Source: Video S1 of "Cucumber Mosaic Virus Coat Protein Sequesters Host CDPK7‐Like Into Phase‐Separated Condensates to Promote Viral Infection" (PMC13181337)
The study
The authors look for host proteins that associate with the coat protein (CP) of cucumber mosaic virus in Nicotiana benthamiana, among them the calcium-dependent protein kinase CDPK7-like, and examine where and in what form the two proteins are found together in leaf cells.

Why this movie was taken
It is part of the live-imaging description of the fluorescent structures seen when both proteins are transiently overexpressed. Leaves were co-infiltrated with Agrobacterium carrying cYFP-CMV CP and nYFP-CDPK7-like and imaged about 60 h later by confocal microscopy. Green is reconstituted YFP (bimolecular fluorescence complementation), which appears where the two YFP halves are brought together. There is no marker for the nucleus, membrane or cell outline. Single panel; no drug treatment is stated for this video. The printed clock runs from 0 to about 4 min 50 s over 120 frames (about 2.4 s apart if evenly spaced). Scale bar 50 µm.

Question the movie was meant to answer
How do the YFP-positive structures behave over a few minutes, in shape, number, position and contact with one another?

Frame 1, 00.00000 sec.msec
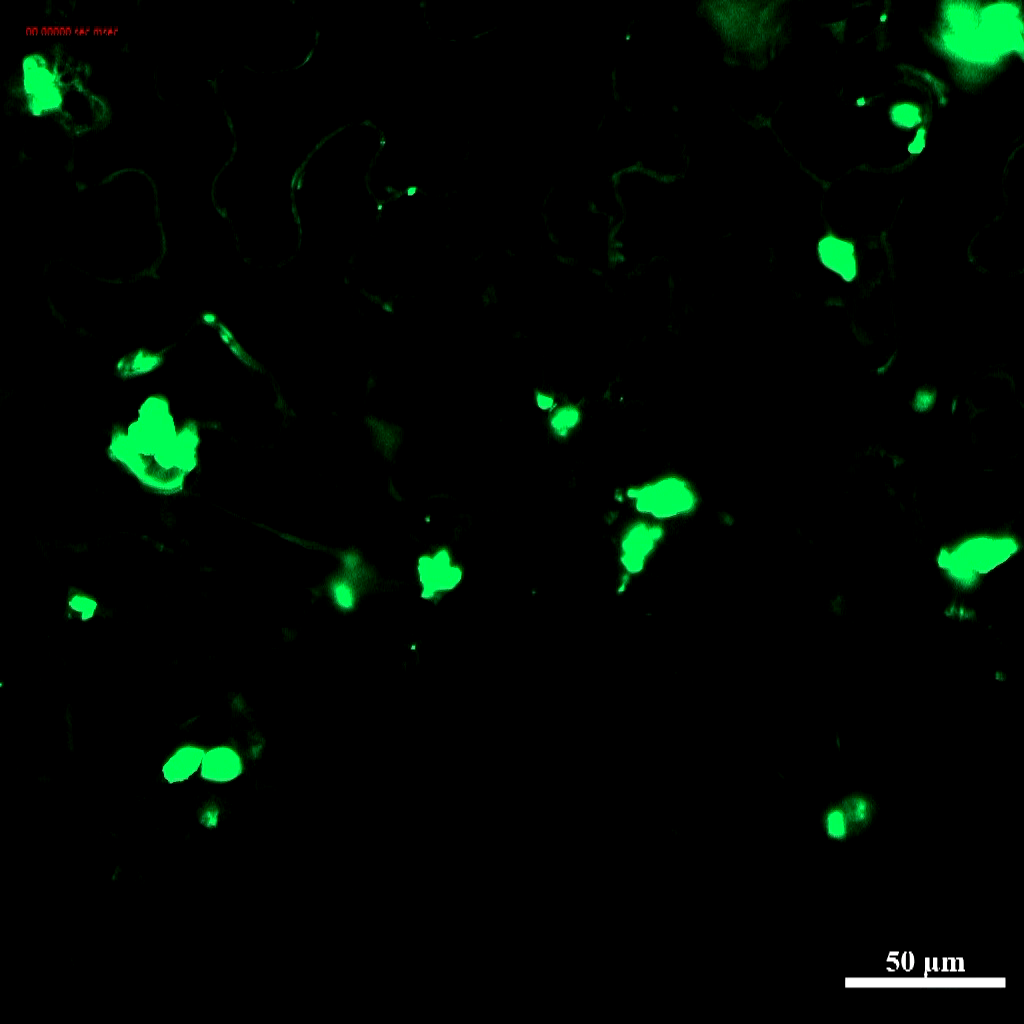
These are leaf epidermal cells of N. benthamiana, in which a large vacuole presses the cytoplasm into a thin layer against the wall and into strands crossing the cell, normally kept streaming by myosin on actin. Agrobacterium has made them overexpress CMV coat protein, which binds and packages viral RNA, and CDPK7-like, from a kinase family that turns calcium signals into phosphorylation. YFP reports where the two came close enough for its halves to join; because that joining is largely irreversible, the signal shows accumulated complexes and may itself stabilise them.

At the start, the complexes are already concentrated into bodies, from puncta of a micrometre or two to masses over 20 µm across, while only faint signal traces the wavy cortical cytoplasm of lobed pavement cells and a few strands. Some bodies are smooth and rounded, including a touching pair; others are lobed, like clusters of smaller units. The largest cluster borders a dim space enclosed by a curved rim, possibly a nucleus or vacuole, but no marker settles this. Saturation hides internal structure. Fluid condensates, solid aggregates and complexes gathered on membranes all remain possible; the movie can test whether bodies travel with streaming, change shape, merge or split.

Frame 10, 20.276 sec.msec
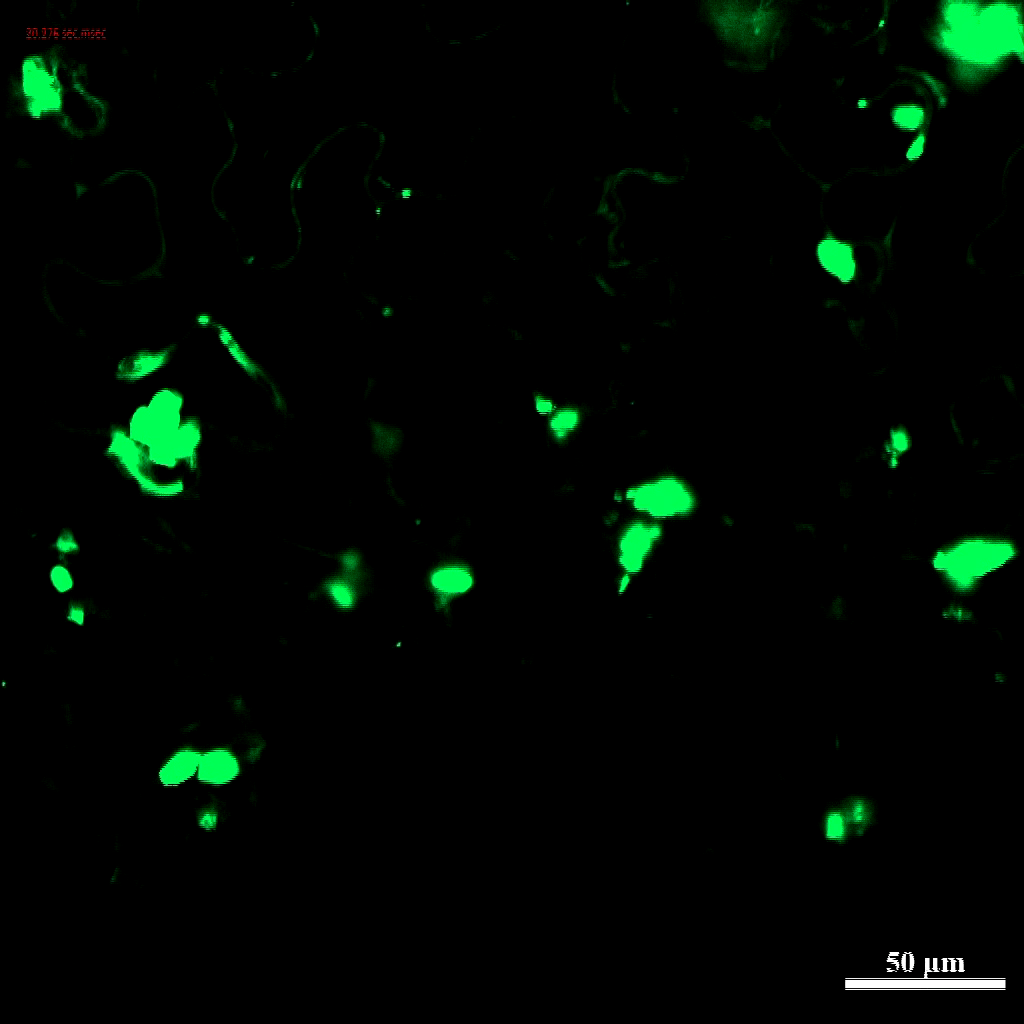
The cytoplasm is moving some complexes while leaving most large bodies anchored or nearly so. In the right part of the field, a small body travels about 14 µm in its first 13 s, roughly 1 µm/s, a speed compatible with actin-myosin streaming, then almost stops as it meets a smaller body already lying there. The neighbouring large masses stay put.

The bodies also change form. The lobed body near the middle loses its lobes within about 3 s, is a smooth oval by about 8 s and then holds that outline. Fluid material rounding up under surface tension would do this, but its outlined area also falls by a third, so turning or a change of depth is at least as likely, and the dim tail now beneath it suggests some parts sit out of focus. At far left, one small body elongates, thins to a neck and separates into two, while a third comes into view above. This could be fission or two adhering bodies pulled apart by flow.

In the largest cluster, the lobes shift a few micrometres from the curved rim, so the two are not rigidly joined. The touching smooth pair does not merge, arguing against rapid fusion there.

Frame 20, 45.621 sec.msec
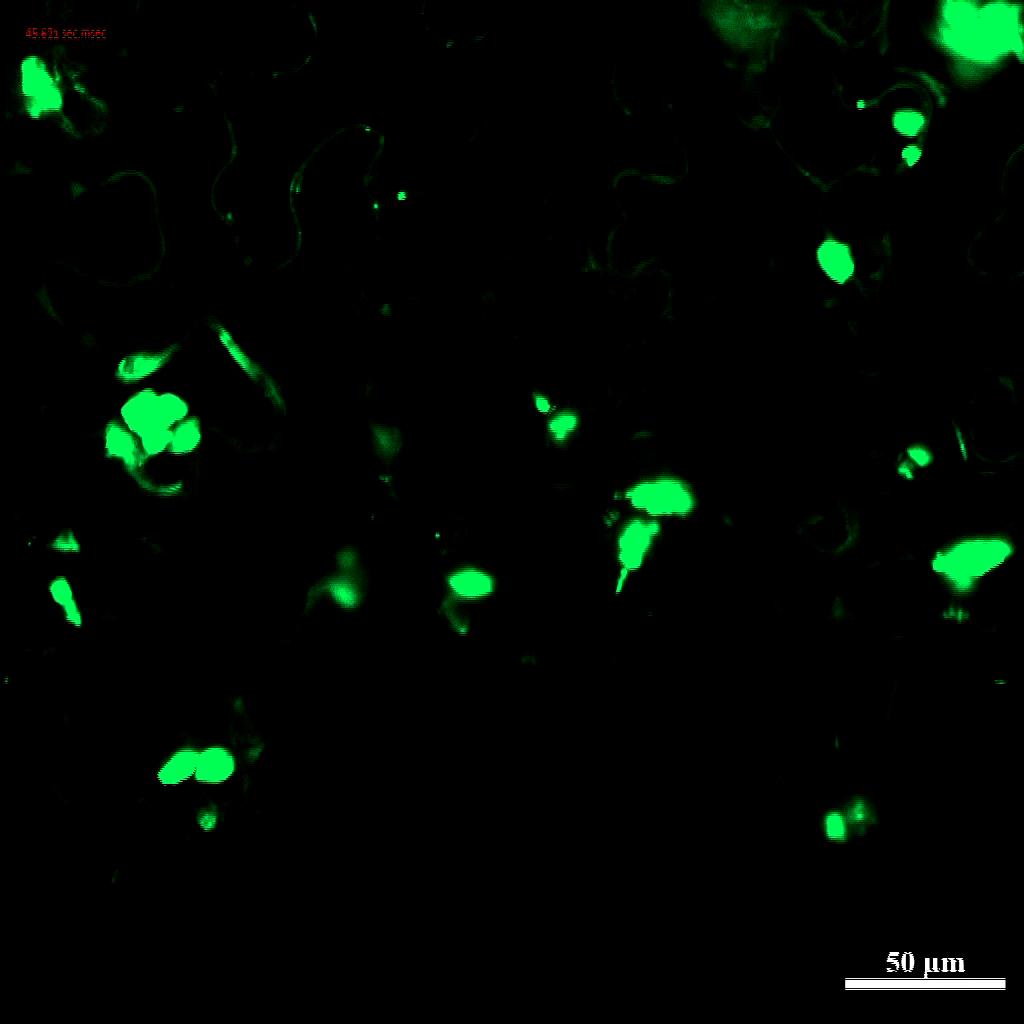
The complexes make and break contact and blend at most partly, as if cytoplasmic motion brings bodies together faster than they can coalesce, if they can. On the right, the body that had met its smaller neighbour packs against it into one outline at about 28–33 s, then separates again into two pieces over the next 12 s. Because the two arrived separately, this is reversed contact more than fission, and a shared outline here did not mean fusion. At far left, the middle body first meets its upper neighbour, stays against it for about 10 s, leaves, then joins the lower one as a narrow-waisted dumbbell. This again favours adhesion and separation, although overlap in depth could mimic contact.

The smooth pair changes the other way. The upper part of its seam fills and the bright bridge thickens from about 5 to 6 µm, leaving a cleft only on the lower side. Slow partial coalescence would do this, as would tighter overlap hidden by saturation.

In the largest cluster, the lobes slowly rearrange: the upper part broadens, clefts sharpen and the left lobe rounds as the adjoining rim thins. Material may be moving from rim to lobe, but the cluster could instead be turning or changing depth. The central oval moves about 6 µm with its outline nearly intact, while its faint tail extends, perhaps along a cytoplasmic strand.

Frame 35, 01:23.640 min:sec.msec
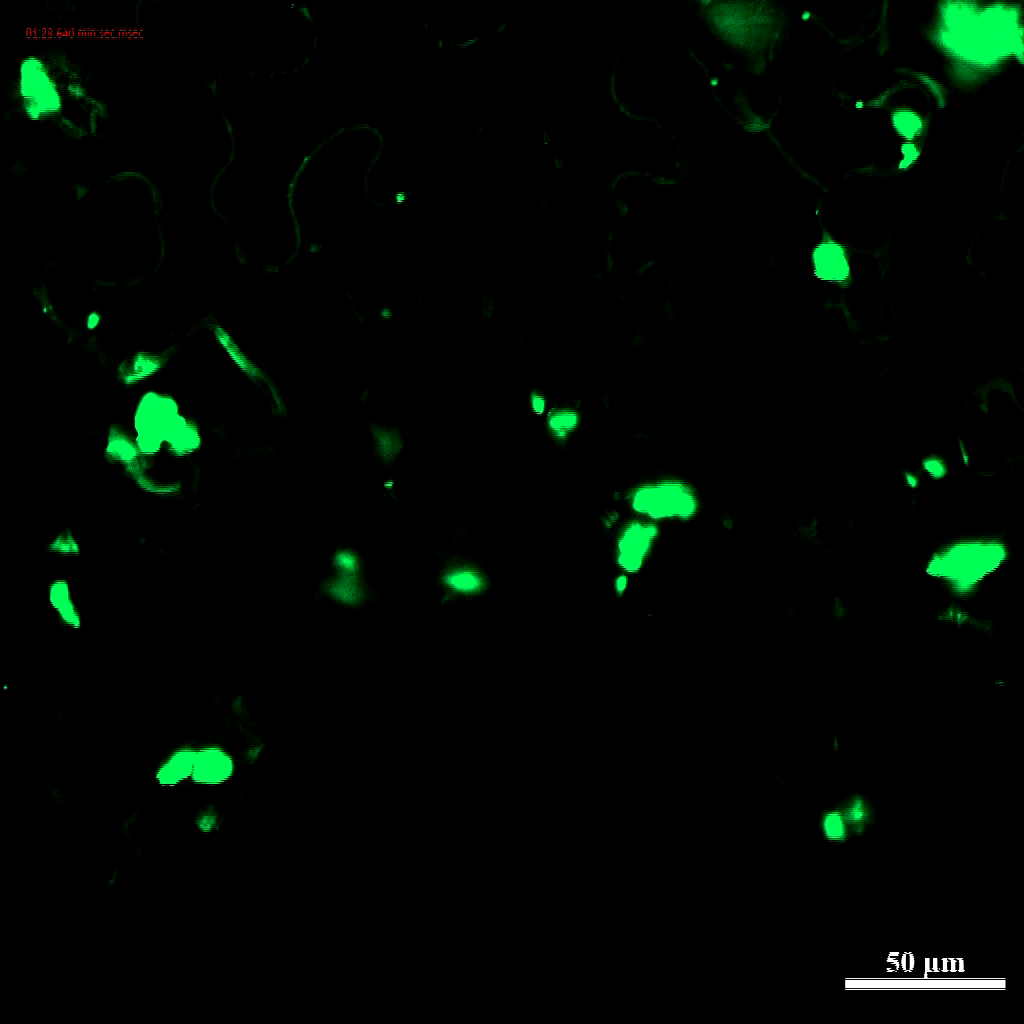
Some complexes now stay joined and lose their boundaries, as slow coalescence would produce, while others come apart. In the largest cluster, the cleft beside the right lobe closes within about 15 s, leaving one continuous mass notched below; over the same period the upper part narrows and the left lobe dims. Fusion could explain the lost cleft, but the narrowing and dimming suggest that turning or a depth shift contributes, and saturation could hide a remaining boundary. The far-left dumbbell also stays joined and its waist partly fills. The bridge across the smooth pair reaches about 7 µm, though a cleft still cuts in from its lower side, so the two have not rounded into one body.

Beneath the central lobed masses, a thin tail detaches and shortens into a separate compact bead within roughly 20 s, then persists. A fluid thread pinching off would do this, as would a tilting, partly out-of-plane strand. On the right, the two pieces drift fully apart. The central oval shrinks and dims as its tail disappears, more likely leaving the focal plane than dissolving.

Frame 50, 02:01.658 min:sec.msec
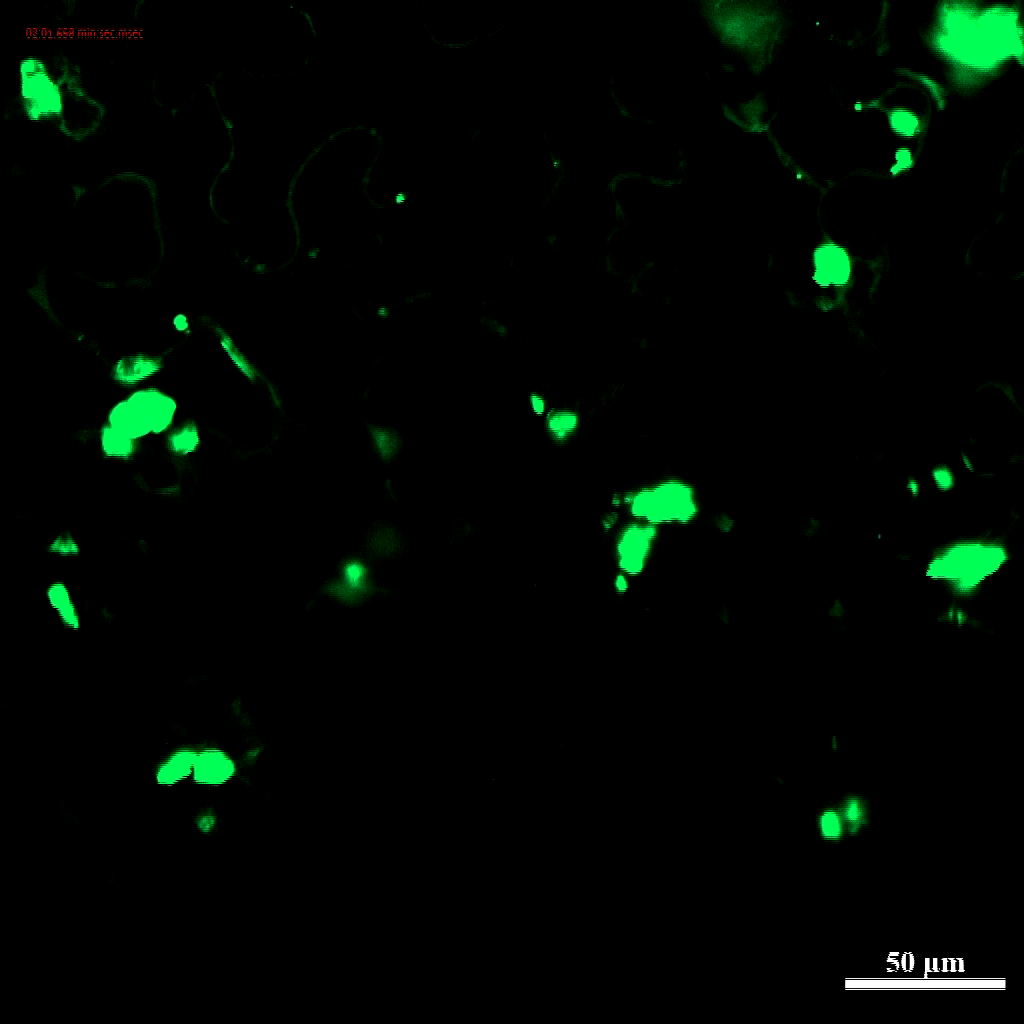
The largest cluster exchanges neighbours rather than fusing. Its right lobe, which seemed to have merged, becomes distinct again by about 1:48 and then lies completely apart, while the main mass tilts and joins the left lobe. So the lost cleft I read as possible coalescence was probably close contact or overlap. Adhering units pulled by cytoplasmic flow would do this, as would a turning cluster, and the fading rim suggests some depth change. Fission of a fused fluid mass is less likely but not excluded. The smooth pair also loosens slightly: its bridge thins from about 7 back to 5 µm as the lower cleft deepens, so its partial blending was not a steady advance.

Streaming continues beside anchored masses. A punctum travels about 40 µm along a strand at upper right, near 1 µm/s. Above the cluster, a small body dawdles, stretches, then runs over 20 µm and looks round again, suggesting intermittent myosin-driven transport of deformable material. The central oval, a body over 10 µm long, speeds up to about 1.3 µm/s as it blurs and fades, so large bodies can travel too, and departure from focus is favoured over dissolution.

The bead beneath the central masses stays separate.

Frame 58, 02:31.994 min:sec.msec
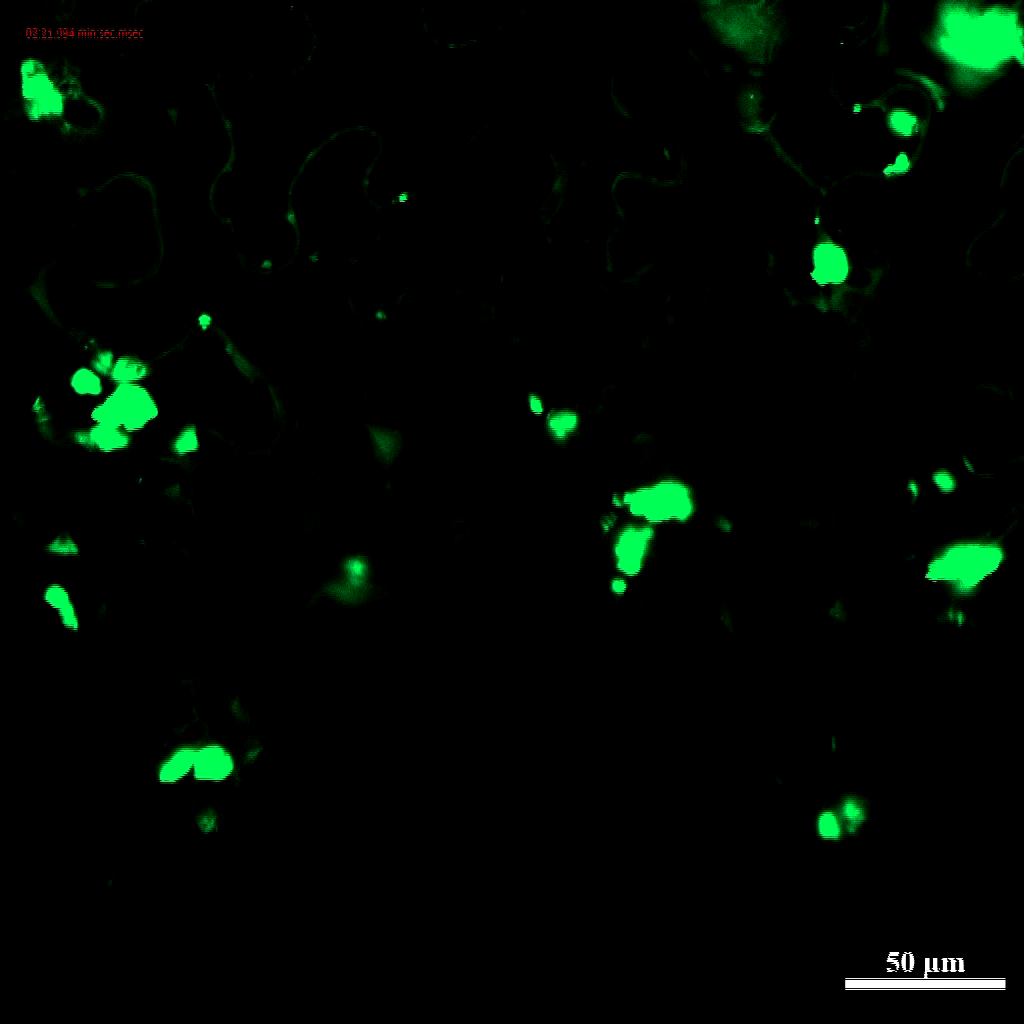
The largest cluster keeps trading discrete bodies, as expected if many complexes are held together by weak adhesion rather than fused into one mass. A lobe emerges on its left side, a cleft deepens, and within about 10 s a compact body roughly 8 µm across lies free and drifts about 5 µm away. The main mass loses about a tenth of its area, less than the freed body covers, so part of the lobe probably lay over or under it; fission of a cohesive fluid is also possible. As that body leaves, the small body above the cluster comes into contact with its top. Two further dim bodies appear beside the cluster without visibly budding from it, suggesting rotation or a depth shift. Its earlier right lobe stays separate.

Streaming is intermittent. The upper-right punctum covers about 15 µm in 7 s, near 2 µm/s, then stalls on its strand several micrometres short of a large anchored body, perhaps caught in denser cytoplasm. The small body that ran above the cluster creeps about 8 µm along its strand. The central oval, now only a faint blur, still moves at about 1.2 µm/s.

The smooth pair stays bridged above and cleft below after almost two and a half minutes, so contact alone does not bring rapid, complete coalescence.

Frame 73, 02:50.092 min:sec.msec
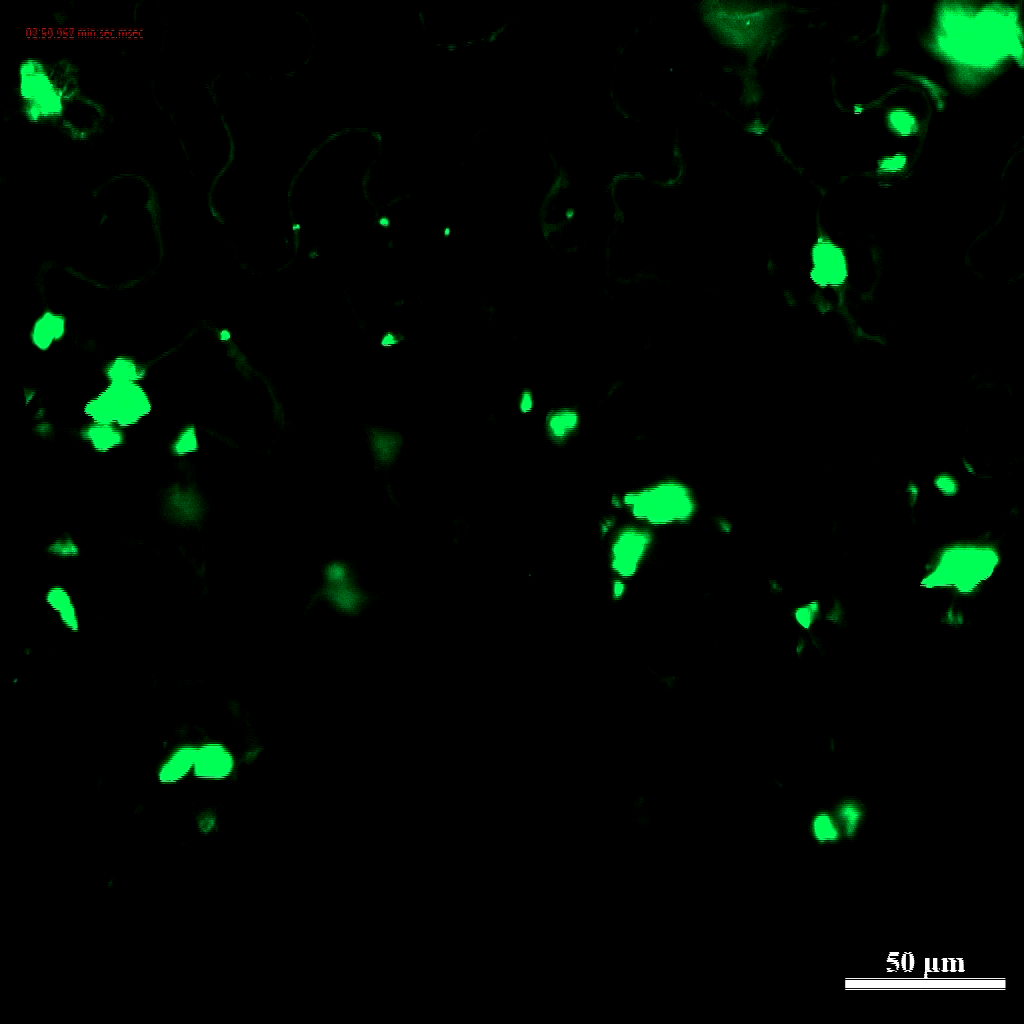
The cytoplasm carries several complexes together, and one group gives the clearest candidate yet for coalescence. The compact body that left the largest cluster drifts away at about 0.5 µm/s, accompanied by two or three small, textured bodies. They meet it at about 2:37 as a chain some 19 µm long; one part fades instead of joining, and by about 2:52 the rest shares a single outline of roughly 14 by 7 µm. By 3:00 that outline has shortened to about 12 by 8 µm and the group slows to a stop, about 20 µm from its start. Fusion and rounding of cohesive fluid would do this, but so would tight packing or one body overlying another, with saturation hiding the boundaries. The smooth pair keeps its lower cleft at three minutes, so if fusion occurred, contact alone does not determine it.

A large blurred body comes into view beside the largest cluster. It lies on the path of the central oval and arrives when that body's speed of about 1.3 µm/s would bring it there, so it is probably the oval carried some 60 µm out of focus, which argues against dissolution.

Streaming remains local. A small body enters at right, travels about 13 µm at nearly 1 µm/s, then slows beside dim material. The upper-right punctum finally touches its anchored neighbour.

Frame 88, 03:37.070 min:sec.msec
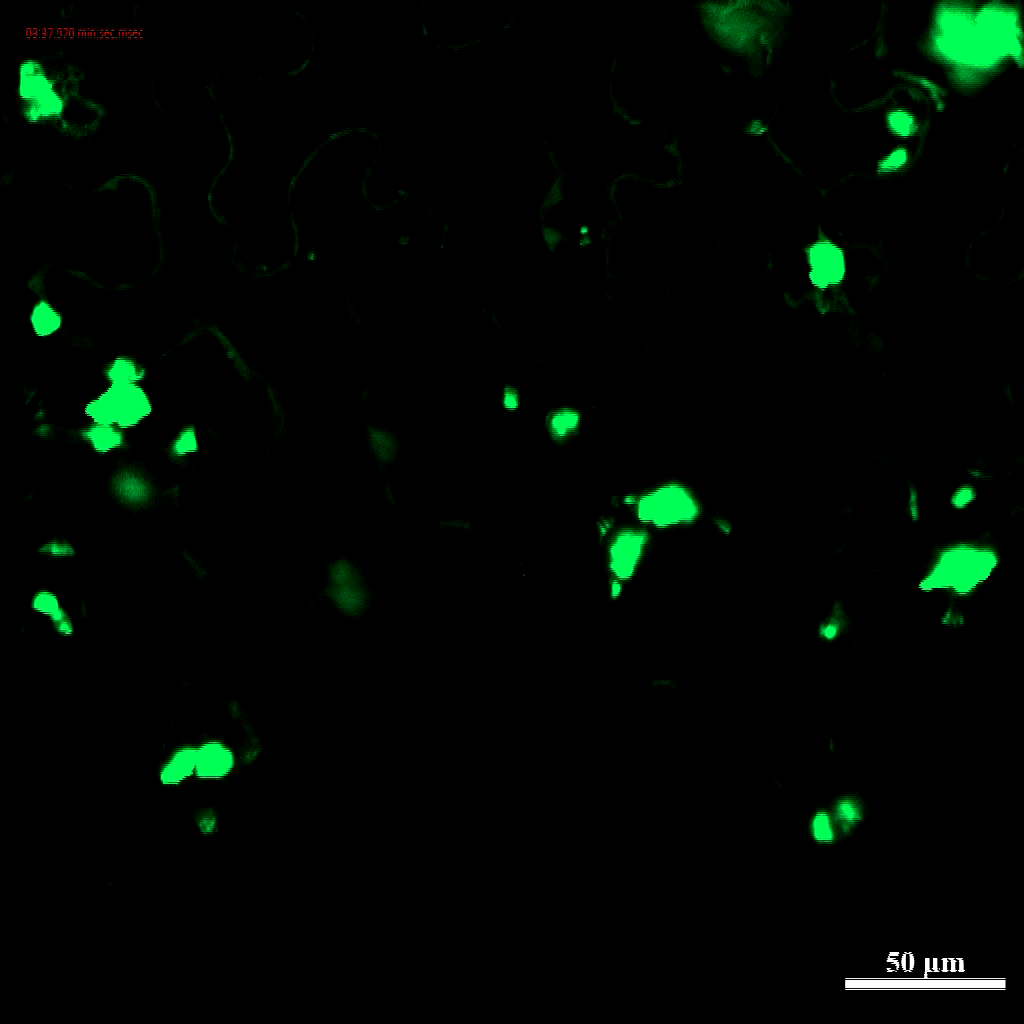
Some contacts between complexes reverse over these 38 s while one joined group rounds up. At far left, the body that appears to have formed from the dumbbell narrows near one end from about 3:20 and becomes a rounded head with a small bead at its tip. The filled waist I took at 1:23 as a sign of blending was therefore weak evidence; units held by adhesion fit better, though a fluid body necking under flow would look similar. Likewise, a projection on the upper central mass now lies apart from it.

The aggregate that gathered beside the largest cluster shortens from about 12 by 8 µm to nearly round, about 10 by 9 µm, within 8 s and holds that form before turning slightly angular. Fusion of soft material under surface tension would do this; close packing or rotation remains possible, since its outlined area also shrinks. The smooth pair stays bridged with its lower cleft, although one member grows a shoulder, so it may itself be deformable or composite.

Streaming continues unevenly. The blurred body, probably the former central oval, drifts about 17 µm toward the largest cluster, near 0.45 µm/s, while the anchored masses barely move. The upper-right punctum slides along the edge of its anchored neighbour and is no longer distinct by about 3:18, either absorbed or lost from focus. Several other puncta fade, including the one on the strand above the cluster, more likely by leaving the focal plane than by dissolving.

